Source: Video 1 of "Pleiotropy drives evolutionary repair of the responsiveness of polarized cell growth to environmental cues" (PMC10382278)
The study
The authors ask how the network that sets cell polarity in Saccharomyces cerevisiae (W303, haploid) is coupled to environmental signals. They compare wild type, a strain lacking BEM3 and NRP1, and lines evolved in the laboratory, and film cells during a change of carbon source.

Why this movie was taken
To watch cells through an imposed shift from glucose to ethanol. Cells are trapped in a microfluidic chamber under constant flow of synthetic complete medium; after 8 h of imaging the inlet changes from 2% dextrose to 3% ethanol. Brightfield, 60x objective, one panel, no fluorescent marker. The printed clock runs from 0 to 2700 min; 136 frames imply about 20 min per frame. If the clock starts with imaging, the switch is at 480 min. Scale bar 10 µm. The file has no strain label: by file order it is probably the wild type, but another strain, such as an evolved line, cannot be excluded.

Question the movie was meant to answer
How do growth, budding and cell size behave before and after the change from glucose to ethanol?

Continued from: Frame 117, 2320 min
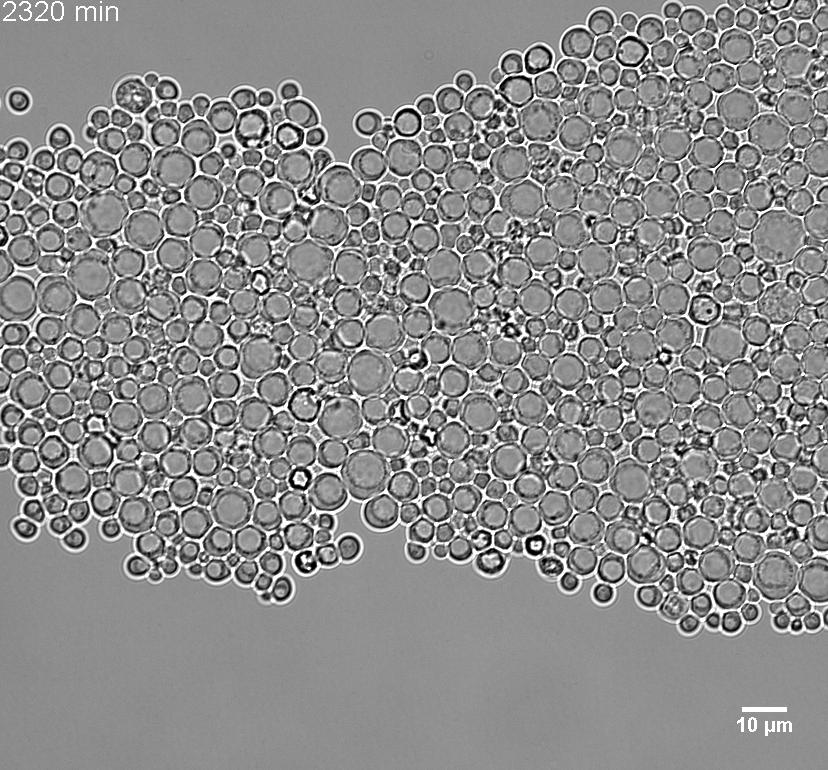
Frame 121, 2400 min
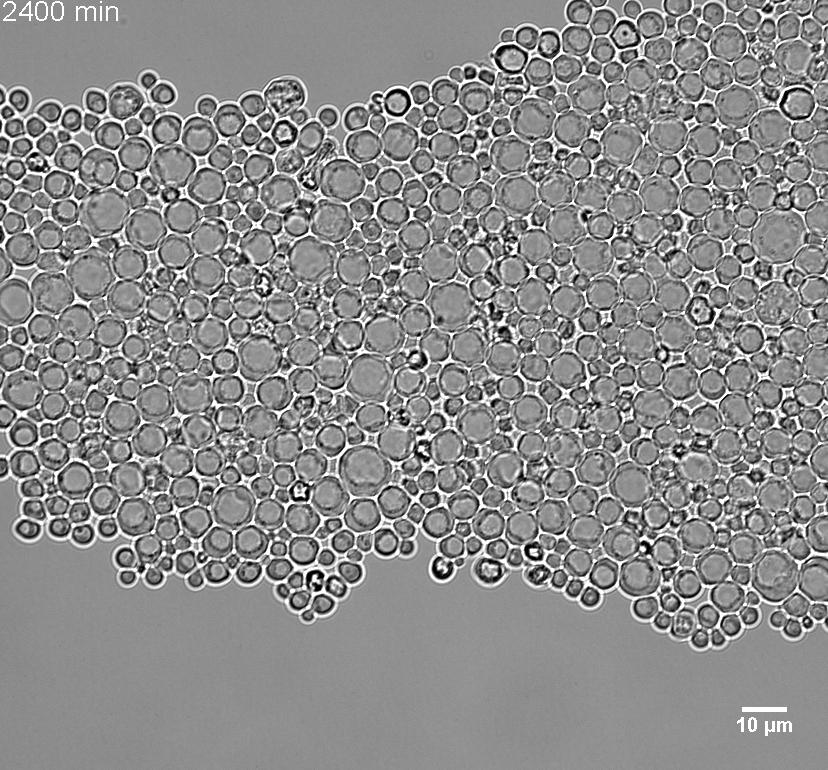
Lysis and budding still run side by side, but the timing of death now varies more clearly between cells. A roughly 8 µm cell at the smaller colony's left is smooth at 2320 min, dark-edged at 2340 and a remnant by 2360. Where the colonies meet, a 10 µm cell vanishes by 2340 with no dark stage caught, while the dark-edged cell touching it holds its outline until 2380 and is gone by 2400. Dark edges therefore probably mark cells already failing or dead, whose envelopes can hold for 20 to over 60 min before giving way.

Nearby giants are intact and still swelling: one widens from about 11 to 12 µm with no visible bud, so continued growth without division keeps adding cells to the at-risk class.

The smaller colony's lower tip advances about 3–4 µm with new small bodies, consistent with budding. Its elongated top cell is no longer recognisable by 2380, when a granular body appears on the rim; whether this is its remains or drifted in is unresolved.

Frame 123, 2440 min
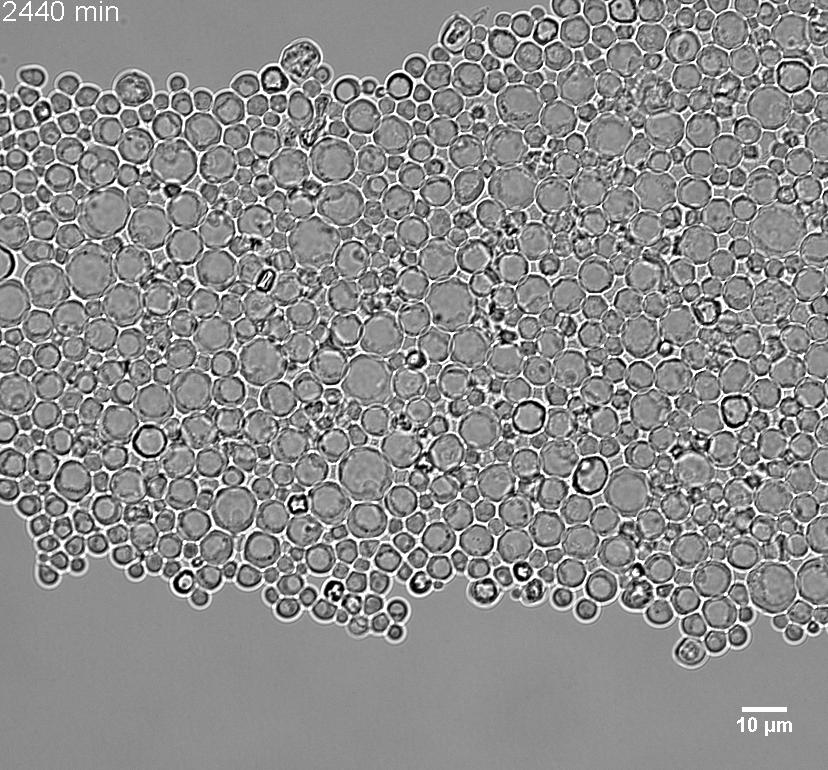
The colony abruptly speeds up, while large cells go on dying. For at least four hours the cell sheet had spread by only about 0.3–0.6% in area per 20 min; from 2400 min it spreads by about 1.5–1.8%, three to five times faster, and the lower margin's step rises from under 1 to about 2 µm. Over the same frames the smooth round vacuoles of many large cells become uneven. A change across the whole field within about 20 min suggests a shared trigger, such as altered medium or flow, rather than each cell finishing its own adaptation. The study's other film also changes, at 2420–2440 min, which fits, but no switch at this time is documented.

On the larger colony's lower rim, a roughly 9 µm cell, smooth at 2400 min, is dark-edged at 2420 and shrunken and granular at 2440. An 8 µm cell near the smaller colony's lower rim follows the same schedule. At least two others, 7–8 µm across, darken but still hold their outlines, so darkening precedes collapse with a variable delay. The giants of 12 µm remain intact.

Small cells fill the lower notch, and some rim regions shift by 5–10 µm, so sliding adds to growth locally. The granular oval at the upper notch appears fully sized by 2420 min and probably drifted in.

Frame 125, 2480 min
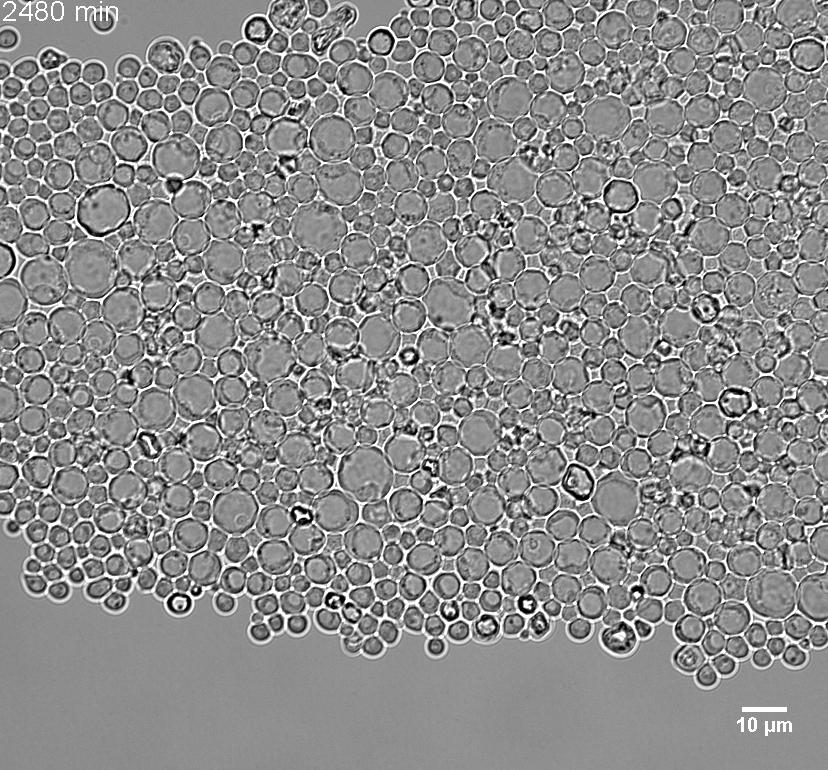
Giants that had held out are now failing, while the surviving population keeps accelerating: the sheet spreads by about 1.8% in area from 2440 to 2460 min and 2.9% in the next 20 min, several times the rate before 2400 min. The acceleration is sustained rather than a single slip, so it probably reflects faster growth and not only release of stored pressure.

Near the larger colony's edge of the field, a giant of about 12 µm disappears by 2460 min, and an 11 µm cell in the bridge does too, neither with a dark stage caught. Another of 11–12 µm, on the smaller colony's side, turns dark-edged only at 2480. Several similar giants stay smooth, so size probably raises the risk of lysis without setting its time.

Two of the 8 µm cells already dark at 2440 are remnants by 2480. A third shrinks and becomes angular but keeps its envelope, again showing variable delay before collapse.

Upper and lower rims move outward together by about 3–10 µm around a steadier interior, as growth throughout the sheet would produce. Small bodies crowding both rims fit continued budding, but individual parentage cannot be followed.

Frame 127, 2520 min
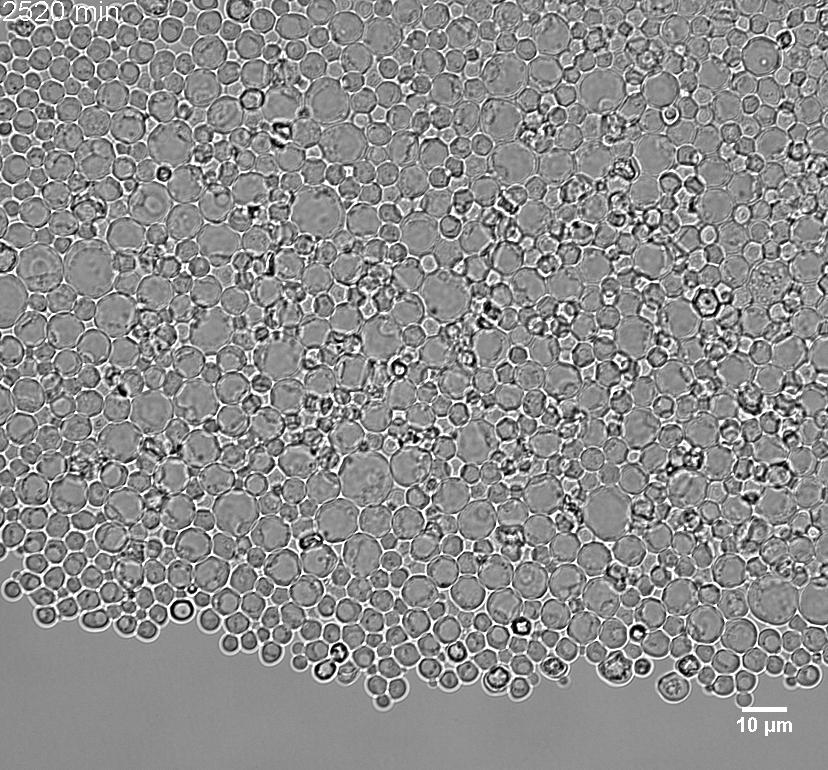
The population now spreads about as fast as respiring yeast can divide, while more of the swollen cells lyse. The upper rim leaves the field and the lower tip advances about 12 µm, more of it after 2500 min, while a giant near the middle hardly moves. Displacement grows with distance from that centre, as expected if growth pressure arises throughout the interior. The tracked sheet expands by about 5% in area from 2480 to 2500 min and 3–5% in the next 20 min, although the later figure is rough because focus shifts. That corresponds to doubling in roughly 5 h, close to the 307 ± 52 min measured for yeast respiring ethanol elsewhere (PMC8594939). Division could therefore supply most of it; what is unusual is how slow the sheet was before 2400 min. Small angular bodies newly visible among the giants may be young cells pressed into the gaps, but a focus change may reveal some of them.

The dark-edged giant of 11–12 µm is gone by 2500 min. A roughly 7 µm cell at the lower rim goes from smooth to dark-edged to shrunken and granular in 40 min, so lysis is not confined to giants. The angular dark cell near the lower rim holds until 2500, then fragments by 2520. The central 12 µm giant persists.

At the lower tip, a tiny bud seen at 2500 reaches about 3 µm, consistent with continued polarised growth.

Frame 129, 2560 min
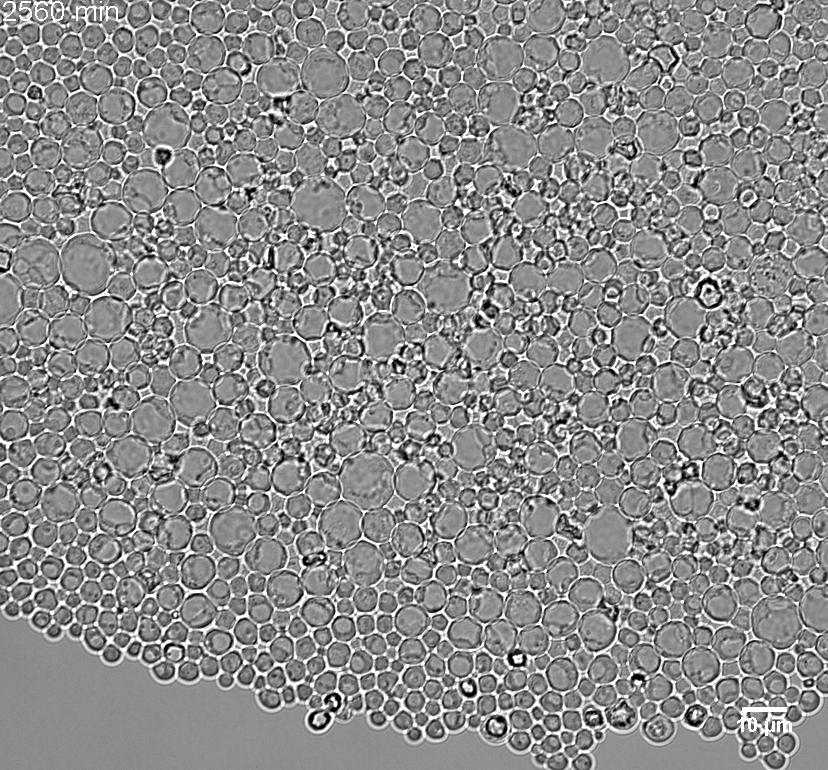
The sheet reaches its fastest spread, as small living cells move outward around and past the dead. The middle hardly moves, while cells on both sides move away from it: the upper and lower halves each stretch by about a tenth in 40 min, and the visible lower margin advances about 9 µm, up to 13 in places. That is a doubling in about 4–5 h, still far slower than on glucose and near the range reported for respiring yeast. Growth throughout the sheet therefore explains most of the movement, with local sliding where a tip cluster of small cells below the margin forms too quickly for budding alone.

The margin is now almost entirely cells of 3–5 µm, packed and angular, whereas the giants lie deeper. One 5 µm dark-edged cell, at the rim at 2520 min, has living cells beyond it by 2560, while other dead cells ride along still intact.

Death continues more quietly: an 8 µm cell near the upper edge is probably the one that collapses into an angular shell. Most giants persist, and some show new internal lines, perhaps vacuole membranes dividing, though focus also shifts.

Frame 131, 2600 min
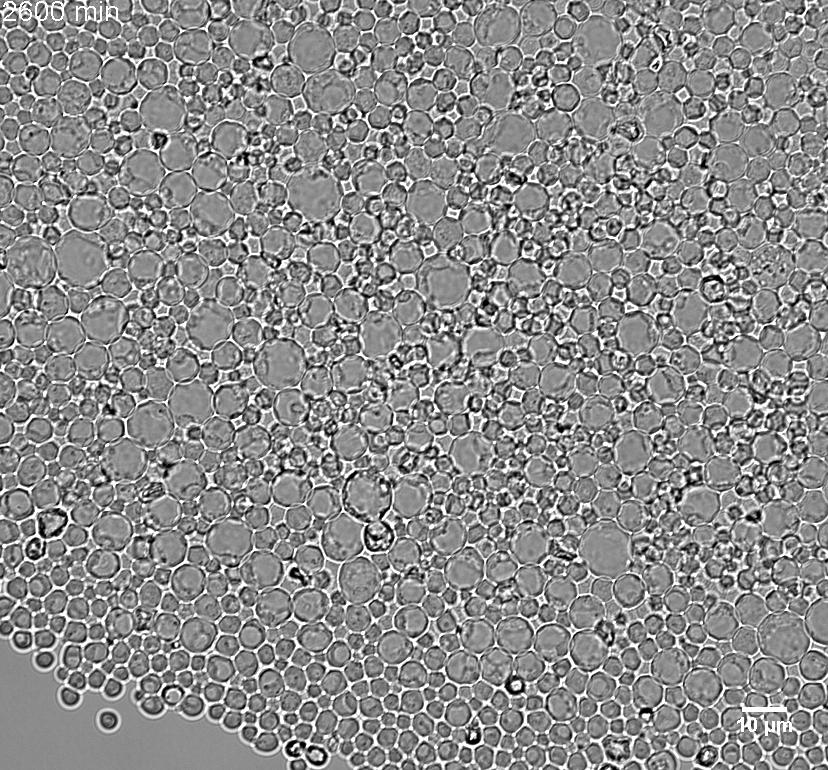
Swollen cells keep dying while living cells spread outward, but two deaths now hint that giants can bud after all. A giant of about 12 µm, probably the persistent central one, and the body of about 6 µm against it both become dark-edged by 2580 min. So do a cell of 8–9 µm near the left rim and its smaller neighbour, and both are shrunken and angular by 2600. Large and small partners failing within one 20 min frame may be mothers and buds still sharing cytoplasm, so one breach kills both; local damage could also explain it. The earlier description of giants as growing without budding may therefore be too strong. The central giant still holds its outline.

Between the giants in the interior, small angular bodies with bright centres become more numerous. They are probably young cells packed above or below focus as division continues where sideways room is short; shrunken dead cells and a focus shift could add to them.

The lower margin advances another 5–11 µm, more in a few places, and cells at the top move about 4 µm the opposite way around a still middle, so growth pressure acts in both directions. At the margin's left end gaps open between small cells and one detaches by 2600, so separated cells can disperse.

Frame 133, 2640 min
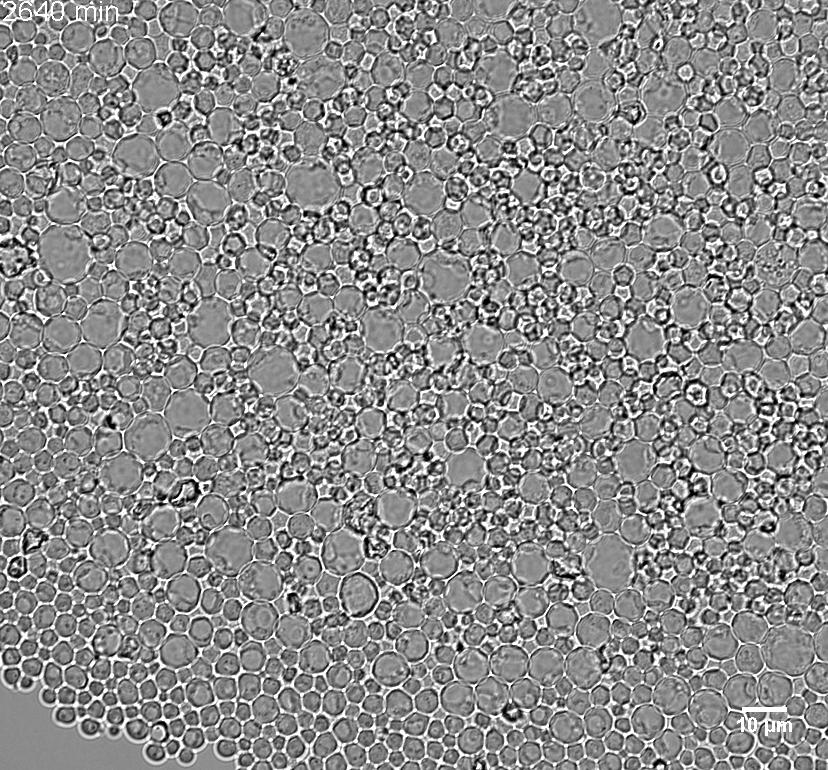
Lysis continues, and a mottled interior now appears to precede the dark edge in some swollen cells. A roughly 11 µm giant beside the left field edge, mottled at 2600 min, is dark-edged at 2620 and granular wreckage by 2640; a 9 µm cell below the centre is mottled until 2620 and dark-edged at 2640. Vacuoles or cytoplasm may be breaking down before the envelope fails, but another mottled cell at the right persists, so the sign is not decisive. The dark-edged central giant collapses by 2620, its smaller partner by 2640: they darkened together, but their envelopes yielded separately, so the mother–bud reading remains unproven.

Clusters of small angular bodies spread through the interior, filling the spaces between giants. They probably mark continued division that now stacks cells in depth, because the sheet's sideways expansion eases slightly, to about 4–5% per 20 min, as they accumulate; debris and focus may contribute.

Living cells still carry the lower margin outward by about 4–10 µm, while those above move about 4 µm the opposite way around a nearly still middle. The gaps at its left end close again, so the loosening noted earlier was temporary; the detached cell was either overtaken or washed away.

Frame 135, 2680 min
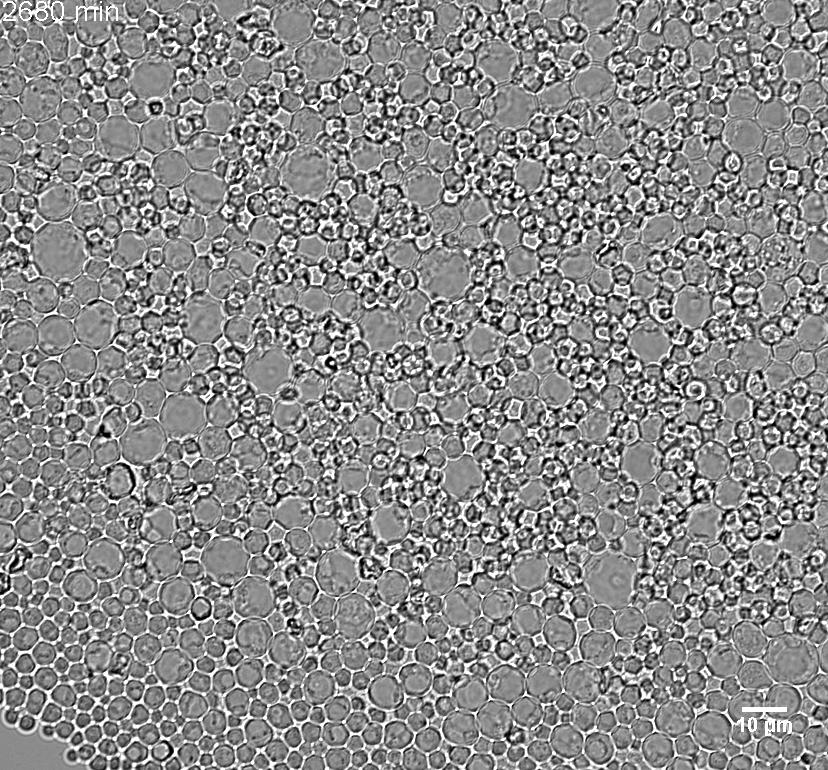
Small cells now crowd the interior while failure of swollen cells continues. Bodies of about 2.5–4 µm with bright centres form continuous clusters between the giants, whereas the outer margin stays a flat sheet of clearly outlined small cells. The clusters are probably living cells layered in depth where neighbours block sideways growth, since the sheet's expansion falls to about 3.6% per 20 min as they thicken. Some may instead be shrunken or dead cells; brightfield cannot decide.

One cell weakens the reading of dark edges as an early sign of collapse. The 9 µm dark-edged cell below the centre loses its dark edge by 2660 min, yet a round cell of similar size holds the same place among the same neighbours through 2680. It may be a pale ghost that has leaked cytoplasm while its wall held, a recovered cell, or a neighbour shifting in; focus could also contribute. Another cell of about 9 µm at the lower left is mottled at 2660 min, then dark-edged and shrunken to roughly 7 µm at 2680, suggesting water loss as its membrane fails.

Living cells push the lower margin out another 7–9 µm, while the middle barely moves and upper cells shift 2–3 µm the opposite way, as internal growth pressure predicts.

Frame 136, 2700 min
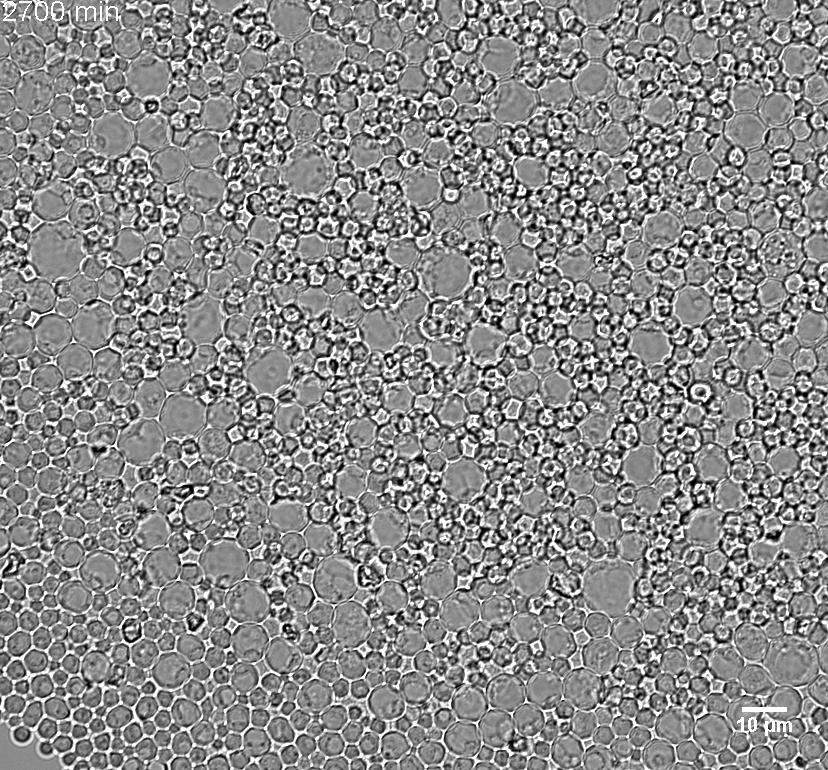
Growth and lysis still run together at the end of the movie, but the deaths seen now are mostly in ordinary-sized cells. The shrunken 7 µm cell at the lower left, dark-edged at 2680 min, breaks into granular remnants. Below it, a dark-edged cell of about 5 µm becomes small and angular, and another, smooth at 2680, turns dark and angular within the same 20 min. The largest giants, near 12 µm, stay smooth. Radius-dependent wall tension is therefore at most part of the cause; metabolic or membrane damage probably contributes.

Living cells advance the visible margin by about 2–3 µm, against about 4 in the preceding 20 min, and the sheet's expansion falls to 2.7%, half its peak. The clusters of small bodies between giants thicken further, so growth is probably being diverted into depth as the crowd becomes wider and harder to push.

Overall, the switch brought arrest, then enlargement with a few restarted buds, then unevenly timed budding, and after 2400 min a sudden faster spread. The final population mixes small cells with swollen ones, unlike the more uniform glucose colonies.

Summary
Budding yeast multiply by focusing Cdc42 and secretion at one cortical site, building a daughter there. On glucose, presumably until 480 min, the cells did this steadily: two founder groups of about 4 and 6 bodies doubled every 85–90 min, and most cells stayed at 4–6 µm. Growth then stopped within one frame, between 480 and 500 min, and many cells showed one large round vacuole, as expected when fermenting cells lose glucose. From about 860 min cells enlarged again, probably as respiration and gluconeogenesis were induced. A bud that had stalled at the switch restarted near 1000 min, others swelled from about 1180 min, and budding was widespread by 1760 min; the colonies merged by about 1840 min. Small cells kept budding while others swelled to 9–12 µm. Lysis became frequent among swollen cells from about 2100 min and also took ordinary-sized cells. At 2400 min the sheet's spread jumped from about 0.3–0.6% to nearly 2% in area per 20 min, peaked at 5–6% near 2500–2560 min and fell to under 3% by 2700 min, while small bodies packed the interior. Nearly the whole field was covered at the end.

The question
The movie answers this partly. Before the switch, growth and budding are fast and unsynchronised and cell size is fairly uniform (0–480 min). After it, growth and budding arrest for hours (500–860 min), enlargement returns with a few restarted buds (1000–1180 min), and budding resumes unevenly (1180–1760 min). Size becomes very broad, with bodies of 2–4 µm beside giants near 12 µm (2220–2700 min). The sequence is clear. Budding rates on ethanol and individual parentage are not, because cells crowd, overlap, leave the field and drift in. The strain is unconfirmed and there is no glucose-only control. However, the study's other film stops growing in the same frame and also shows swelling and lysis in a small colony with free space around it, which supports a switch at 480 min and argues against crowding as the only cause of swelling. The frames after 2400 min may report a further change in conditions and should be read separately.

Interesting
1. The whole sheet accelerates within about 20 min at 2400 min, vacuoles change appearance, and the other film also changes at about 2420–2440 min. The acceleration is clear; a shared, undocumented change in medium or flow is a guess. The peak rate, a doubling in roughly 4–5 h, is near that of yeast respiring ethanol elsewhere (PMC8594939), so the slow growth before it may be the oddity. Inlet logs, a tracer dye and a glucose-responsive reporter would test it.

2. The population splits into small and giant cells, and by 2700 min small cells dominate the visible margin. Giants may be cells that lived through the switch, while daughters born on ethanol stay small. The size split is clear; its cause is a guess. Lineage tracking in a sparse chamber, with Whi5 and Cdc42 or septin reporters, would show whether giants delay Start or fail to polarise.

3. Swollen cells often become dark-edged, then collapse after 20 to over 60 min, and some vanish with no dark stage caught. Membrane failure may precede wall failure. I am fairly sure of the sequence, not the mechanism, since smaller cells also die. In two cases near 2580 min a giant and its small neighbour darkened together, perhaps as mother and bud, with low confidence. Propidium iodide, a septin marker and osmotic support with sorbitol would test these ideas.

